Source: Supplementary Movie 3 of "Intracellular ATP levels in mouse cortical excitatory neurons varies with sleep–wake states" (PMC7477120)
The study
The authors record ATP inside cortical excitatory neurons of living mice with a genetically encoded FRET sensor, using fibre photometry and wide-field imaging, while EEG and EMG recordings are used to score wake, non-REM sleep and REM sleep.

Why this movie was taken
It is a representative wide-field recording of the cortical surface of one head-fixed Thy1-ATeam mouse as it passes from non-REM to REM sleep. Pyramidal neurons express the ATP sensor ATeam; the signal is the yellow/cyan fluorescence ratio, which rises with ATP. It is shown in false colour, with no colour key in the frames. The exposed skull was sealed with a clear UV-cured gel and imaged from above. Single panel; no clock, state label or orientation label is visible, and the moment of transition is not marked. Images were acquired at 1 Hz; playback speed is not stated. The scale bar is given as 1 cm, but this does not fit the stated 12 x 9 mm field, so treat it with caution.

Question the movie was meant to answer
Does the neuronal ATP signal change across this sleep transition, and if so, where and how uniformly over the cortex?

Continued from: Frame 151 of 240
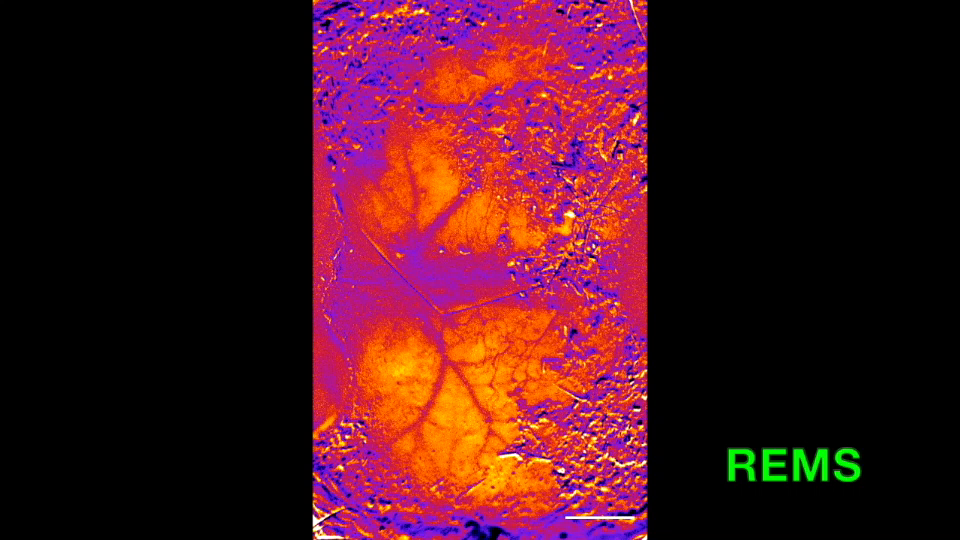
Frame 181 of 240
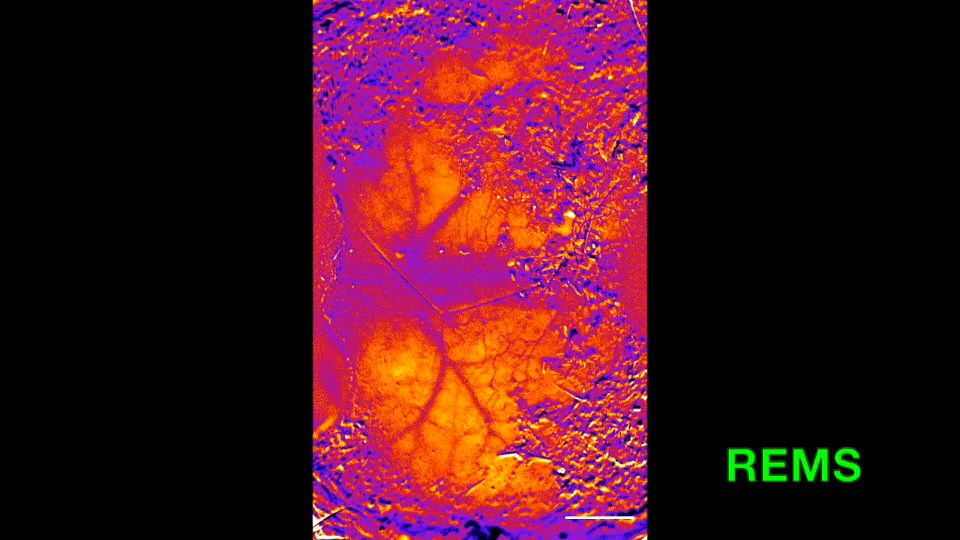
Pyramidal neurons slide slowly back to the lowest ATP level of this REM episode. The ATeam ratio falls by two to three display steps in both hemispheres, reaching about nine to ten below the non-REM mean near frames 174-181. The two hemispheres fall by the same amount, while the lateral patch hardly moves. The level is no lower than the floor reached earlier in REM sleep, so the neurons are returning to that floor and not running down further.

This pattern fits sustained Na+/K+ pump demand edging ahead of mitochondrial synthesis across cortex until the same balance is reached again. The decline is gradual and has no travelling front.

The large veins show no widening, so gross venous dilation does not explain it, though tissue blood volume still could contribute. Intracellular acidification is another possibility: yellow fluorescent proteins dim at lower pH more than cyan ones, which would lower the ratio without any ATP loss (PMC13408869).

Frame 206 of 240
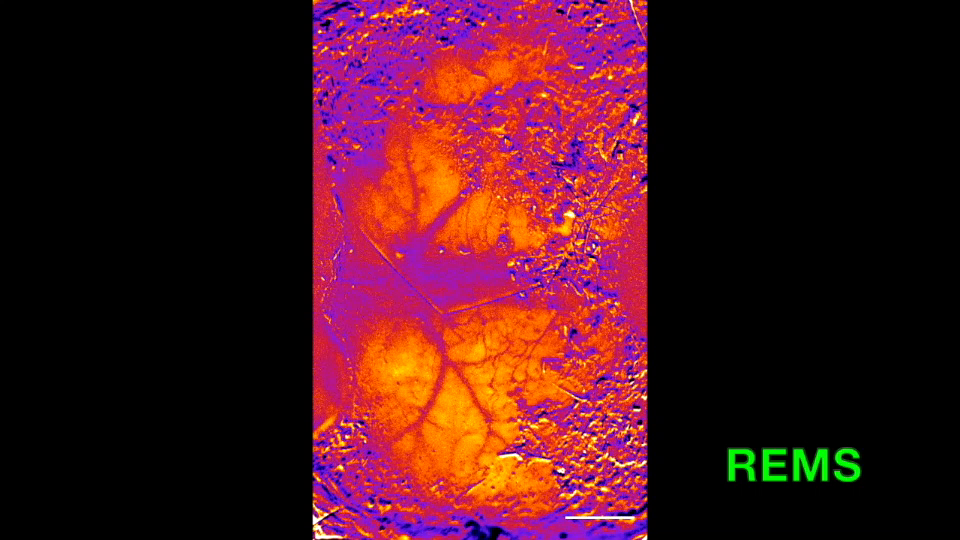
Pyramidal neurons regain ATP over this stretch of labelled REM sleep, with production ahead of use. The ATeam ratio climbs gradually by about four display steps in both hemispheres and about three in the lateral patch, ending roughly five steps below the non-REM mean. The rise is shared across the clear cortex and is about as strong on one side as on the other.

A recovery like this could follow if synaptic activity eased for a while, lowering Na+/K+ pump demand, or if ADP-stimulated respiration and blood supply caught up. It repeats the earlier swing around frame 111, and the reversal argues against steady bleaching of one fluorophore as the main cause of the low ratio, though not against slow changes in blood or pH.

The large veins keep their width, but the surround brightens too, so part of the rise may be optical. ATP thus fluctuates within REM sleep, below the non-REM level, and does not drift one way.

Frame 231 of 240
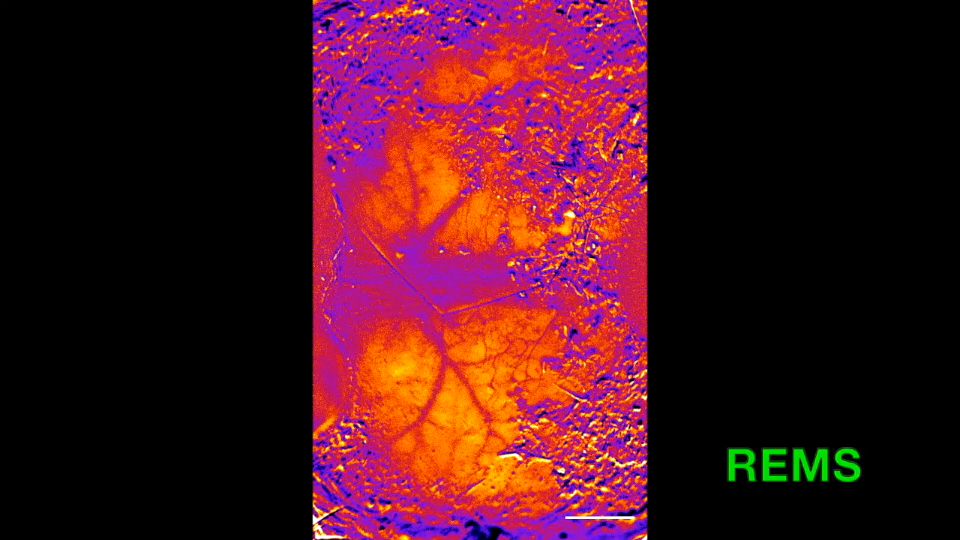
Pyramidal neurons finish their partial ATP recovery and then lose it again late in REM sleep. The ATeam ratio peaks around frames 211-216, about four display steps below the non-REM mean, then drops quickly from about frame 217 and by frame 226 is eight to nine below. Both hemispheres and the lateral patch fall together, each by about four steps, so the interval ends close to the REM floor.

A gradual rise followed by a faster fall, as in the swing that peaked near frame 112, would fit quieter spells in REM sleep in which synthesis rebuilds ATP, ended by renewed synaptic activity that loads the Na+/K+ pump. Blood volume or pH could produce similar swings, and the surround dims with the cortex by one to two steps.

The large veins keep their width, so gross dilation is not evident. The "REMS" label is starting to fade, but without a new state label this does not show that the mouse is waking.

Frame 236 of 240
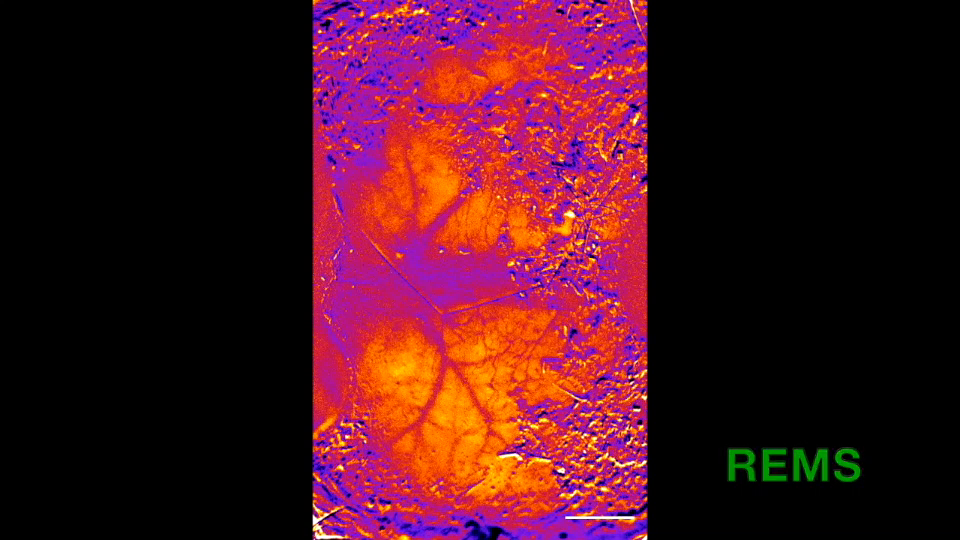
Pyramidal neurons lose slightly more ATP and return to the lowest level of this REM episode. The ATeam ratio slips by about one and a half display steps in both hemispheres and the lateral patch, ending nine to ten steps below the non-REM mean in the hemispheres. The large veins keep their width.

The "REMS" label fades steadily without a replacement, as "NREMS" did before it, so the caption gives no evidence of arousal. In other work, waking from REM sleep constricts arterioles within seconds (PMC7758068), and neuronal ATP rises promptly with arousal (PMC9881222). The authors' REM-to-wake movie shows such a rise in ratio across both hemispheres, and nothing like it appears here, so the neurons still behave as in REM sleep.

The low level fits use and production balanced again at less ATP, with the Na+/K+ pump probably still busy, but it cannot show how fast ATP is turning over. The final distance from the non-REM level still lacks correction for blood and pH.

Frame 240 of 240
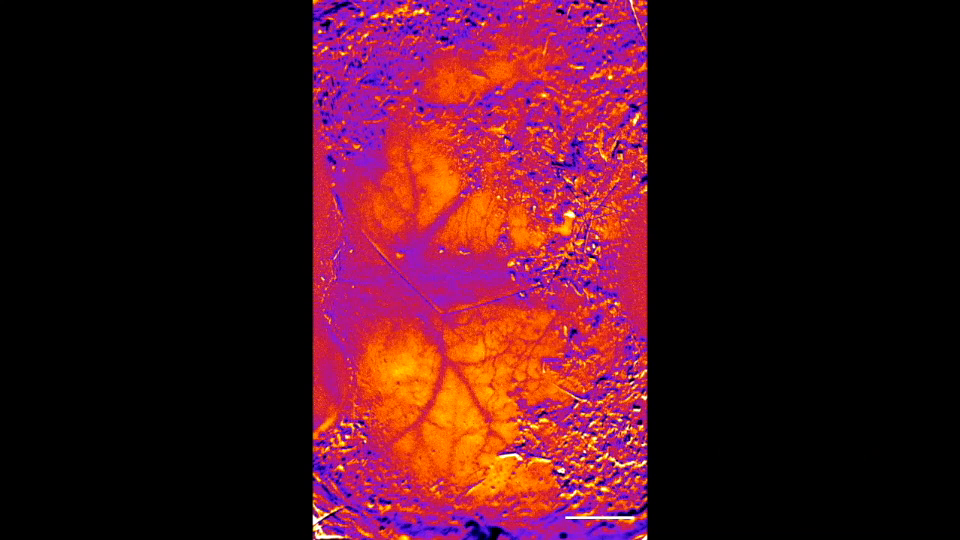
Pyramidal neurons end the recording with ATP production and use roughly matched at the low level of REM sleep: the ATeam ratio stays within frame-to-frame flicker in both hemispheres and the separate lateral patch, and the large veins keep their width. The "REMS" label has now faded out completely with nothing replacing it, so the final sleep state is unlabelled, and nothing in the cortex suggests an abrupt arousal.

Over the whole movie, the best-supported change is a cortex-wide fall in the ratio that begins as the captions change from non-REM to REM and is complete by about frame 50, about equal in the two hemispheres and without a travelling front. The ratio then swings slowly, at times recovering about half of the loss, but in neither hemisphere does it return to the non-REM range. That would fit REM activation raising Na+/K+ pump demand across cortex beyond mitochondrial resupply, even if blood flow also rises. Blood volume and pH remain alternatives for part of it, because the sensor-poor surround follows the swings weakly.

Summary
Pyramidal neurons keep cytosolic ATP roughly constant by matching mitochondrial and glycolytic synthesis to use, much of it by the Na+/K+ pump, with creatine kinase buffering brief mismatches. ATeam reports the resulting level, not the turnover. Time is given in frames because playback speed is unknown; if each frame is one 1 Hz acquisition, frames are seconds.

In labelled non-REM sleep and the first frame of the unlabelled gap (frames 1-24), the ratio wavered by only about two of 256 display steps around a steady mean. It began to fall as the captions changed (frames 25-31), paused, then fell steeply at frames 38-47 to about nine steps below that mean in both hemispheres. It stayed low through REM sleep, bottoming near frame 62, with slow swings. The largest peaked near frames 112 and 211-216 and recovered about half of the fall. Neither hemisphere returned to its non-REM range, and both ended at the REM floor. The large veins never widened.

REM activity probably raised pump demand beyond synthesis until the two matched at lower ATP. The label faded out by frame 240, leaving the final state unlabelled.

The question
Yes: the neuronal ATP signal falls across this transition. Compare frames 1-24 with frame 51 onward. The fall is many times the flicker and about the size of the rise when mice leave REM sleep in the authors' other two movies.

It is widespread and nearly simultaneous: almost all clear cortex falls, by equal amounts in the two hemispheres and by about 60% as much in the lateral patch. Most areas pass the midpoint of the steep phase within a frame or two of frame 42, with no travelling front. The probable midline sinus falls by only one to two steps and the outer surround hardly changes, so it is not a dimming of the whole field.

An independent study of the same mouse line, corrected for blood and pH, also found neuronal ATP falling at REM onset while blood volume rose (PMC13408869). This movie, with one animal and no colour key or such correction, cannot give the size in ATP or prove a purely metabolic origin.

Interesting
First, the fall has two steps: a small one with the caption change and a larger one about 12 frames later. Creatine kinase buffering might delay the second, or REM activity might build up. My confidence is moderate for the steps, low for the cause, because the captions are only a rough clock: in the REM-to-non-REM movie the ratio rises about 15 frames before the label is gone. Traces aligned to EEG-scored onset would test this.

Second, ATP swings within REM sleep by about half of the whole fall, in both hemispheres at once. Quieter and more active spells of REM sleep, or slow changes in supply, could drive this. I am confident of the swings but not of their cause. Simultaneous calcium imaging and EEG theta power would help.

Third, the midline sinus and mottled surround follow the swings weakly. They may carry scattered neuronal light, or shared blood absorption may shift the ratio everywhere. I am confident of the co-variation but not its cause. Haemoglobin reflectance imaging and an ATP-insensitive ATeam variant, which also controls for pH, would separate these.

